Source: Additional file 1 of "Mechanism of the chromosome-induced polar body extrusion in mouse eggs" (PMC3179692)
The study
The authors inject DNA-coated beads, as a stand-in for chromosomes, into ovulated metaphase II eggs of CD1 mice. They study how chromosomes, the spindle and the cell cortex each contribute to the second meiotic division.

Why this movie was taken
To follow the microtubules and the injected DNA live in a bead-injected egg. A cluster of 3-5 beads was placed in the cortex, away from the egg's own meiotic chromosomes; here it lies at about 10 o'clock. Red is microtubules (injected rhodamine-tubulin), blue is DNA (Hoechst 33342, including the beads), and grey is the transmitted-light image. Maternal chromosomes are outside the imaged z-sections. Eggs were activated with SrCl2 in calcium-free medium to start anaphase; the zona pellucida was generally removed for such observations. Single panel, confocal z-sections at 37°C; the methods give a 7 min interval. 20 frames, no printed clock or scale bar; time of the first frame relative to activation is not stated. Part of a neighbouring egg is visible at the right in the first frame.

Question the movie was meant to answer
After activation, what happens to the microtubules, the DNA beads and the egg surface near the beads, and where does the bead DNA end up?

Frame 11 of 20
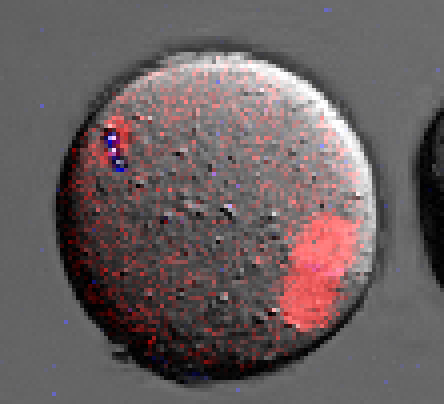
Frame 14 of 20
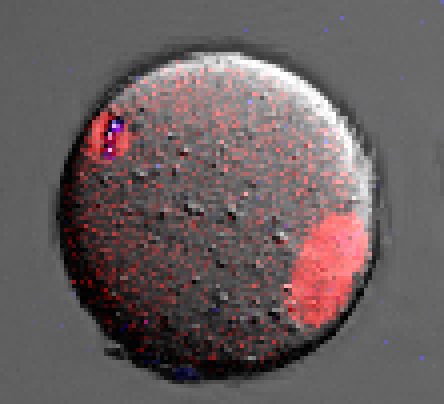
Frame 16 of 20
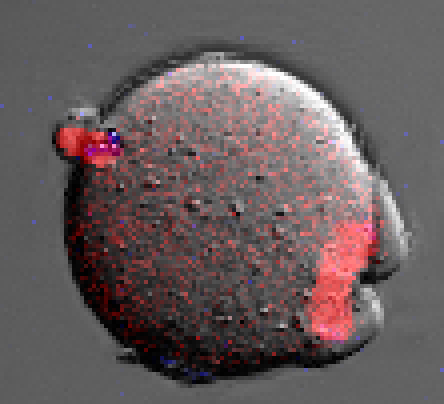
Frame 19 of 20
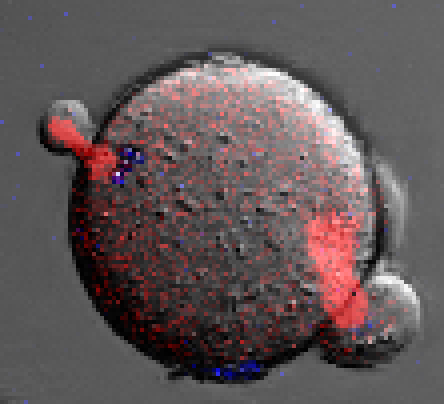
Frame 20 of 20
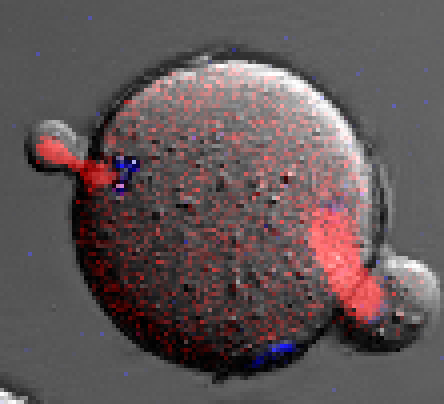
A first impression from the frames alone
All the bead DNA moves to the inner end of a dumbbell-shaped tubulin bundle, leaving a spindle-containing bud with no detectable DNA. Seen: the beads sit within the tubulin at frames 15-16. By frames 17-18 they lie at its cytoplasmic end, and they stay there to frame 20. Tubulin runs through the neck and widens again in the bud, where no DNA signal is visible. Established: beads have no sister chromatids for separase to release, and undivided sperm chromatin usually goes into the ectopic polar body (PMC2746308). Inference: if the neck marks a midzone, the cluster behaved like one undivided chromatid set drawn to one pole, while the opposite DNA-free half persisted. A midzone-like bundle and a polar body-like bud may therefore not need chromatin at both ends. The inward choice is the unexplained part; one end may have won by chance, through an offset at the start, or through cortical resistance.

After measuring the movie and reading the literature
Bead DNA stays in egg, bud gets none
In one mouse egg, DNA-coated beads drove the formation of a small extra bud, yet all the detectable bead DNA ended at the inner end of the spindle and stayed in the egg, as the authors state in the movie's caption and as their group had already described in 2009.

The final layout described by the first reader is real in this egg (1 of 1 filmed). What the movie does not show is a strong inward pull. Measured from the egg surface, the beads lie 13.0 native pixels deep at frame 13, move outward to 8.1 at frame 16, and return to 13.3 at frame 20. Over frames 15-20 the inner tip of the tubulin shifts outward by about 4 pixels and the outer tip runs about 13 pixels out into the bud. So the beads reach the inner end partly by a 3-5 pixel return and partly because the spindle extends outward past them. I withdraw my earlier statement that the protrusion could not explain this.

Relative to the bundle, the shift is clear: bead position goes from +1.5 to +11.8 pixels inward of centre between frames 15 and 20, with all bead signal on the inner half from frame 17. The bundle turns radial and becomes two-humped, thinnest near the neck. Blue pixels in the bud at frames 17-20 are isolated specks at the background rate; the extra hits at frame 16 adjoin the bead chain at the neck. Integrated bead signal does not drop. A bead outside the imaged sections is unlikely but not excluded.

The simplest biology is anaphase in a spindle without kinetochores: the beads act as one mass, end at one pole, and the other half-spindle enters the bud without them. The pulling force, the midzone identity of the neck and the reason for the inward direction are untested here.

The result is in the source paper. The caption says that the bead spindle rotated and that the beads were kept in the egg after ectopic polar body extrusion. Figure 4C shows a second, fixed egg with the same arrangement. All five figures were opened.

The nearest earlier work, PMC2664963, reports that all beads go to one pole, outward or inward, before extrusion and also far from the cortex, with survivin at the midzone. Blocking dynein left beads mid-spindle (n=17 and n=23). The authors call the monopolar movement random, so the inward direction needs no special cause, although I found no in/out count for beads alone. A midzone and a polar body without chromatin at both ends follow from those data. The source adds a limit: a spindle with no chromatin induces no cap or protrusion.

Verdict: layout confirmed, interpretation partly supported, already in the source paper, low interest.

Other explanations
1. Mostly relative motion: the cluster stays near its earlier depth while the spindle rotates and extends outward past it. For: net bead depth change about zero from frame 13, inner tubulin tip moves outward 4 px. Against: beads do return inward 3-5 px after frames 15-16, and published beads do move poleward, also in spindles away from the cortex. As a contribution very likely; as the whole account about 20%.
2. Starting offset decides the direction. For: 72% of bead signal is on the inner half at frame 15. Against: the bundle is nearly round then, and the sign varies at frames 11-14 (+2.7, -0.1, +1.9, -0.9). About 25%, compatible with the main reading.
3. Cortical resistance sets the direction. Against: PMC2664963 reports outward cases and movement before extrusion and far from the cortex. Under 10%; untested here.
4. A bead in the bud missed in z. Against: stable integrated blue and the caption of this 4D movie. About 4%.

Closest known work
PMC2664963 (opened, most of it): same system, all beads to one pole, outward or inward, midzone survivin, ectopic polar body, dynein requirement. Co-injected beads and sperm chromatin went to opposite poles in 7/20 and the same pole in 13/20. What is left as new: nothing beyond this individual live egg.
PMC2746308 (opened around key words): sperm chromatin goes en masse to one pole and in most cases into the ectopic polar body. Differs in chromatin and usual direction.
PMC3179692 (source, opened): states and shows the result.

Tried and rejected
Withdrawn: my earlier argument that beads leaving the tubulin mask shows they were not left behind by the protrusion. An outward-moving spindle would give the same, and the egg-frame measurement shows little net bead movement. Also rejected: bead loss out of the plane, a faint bead in the bud, repeated frames. The first bead centroid mixed in stray pixels and was replaced.

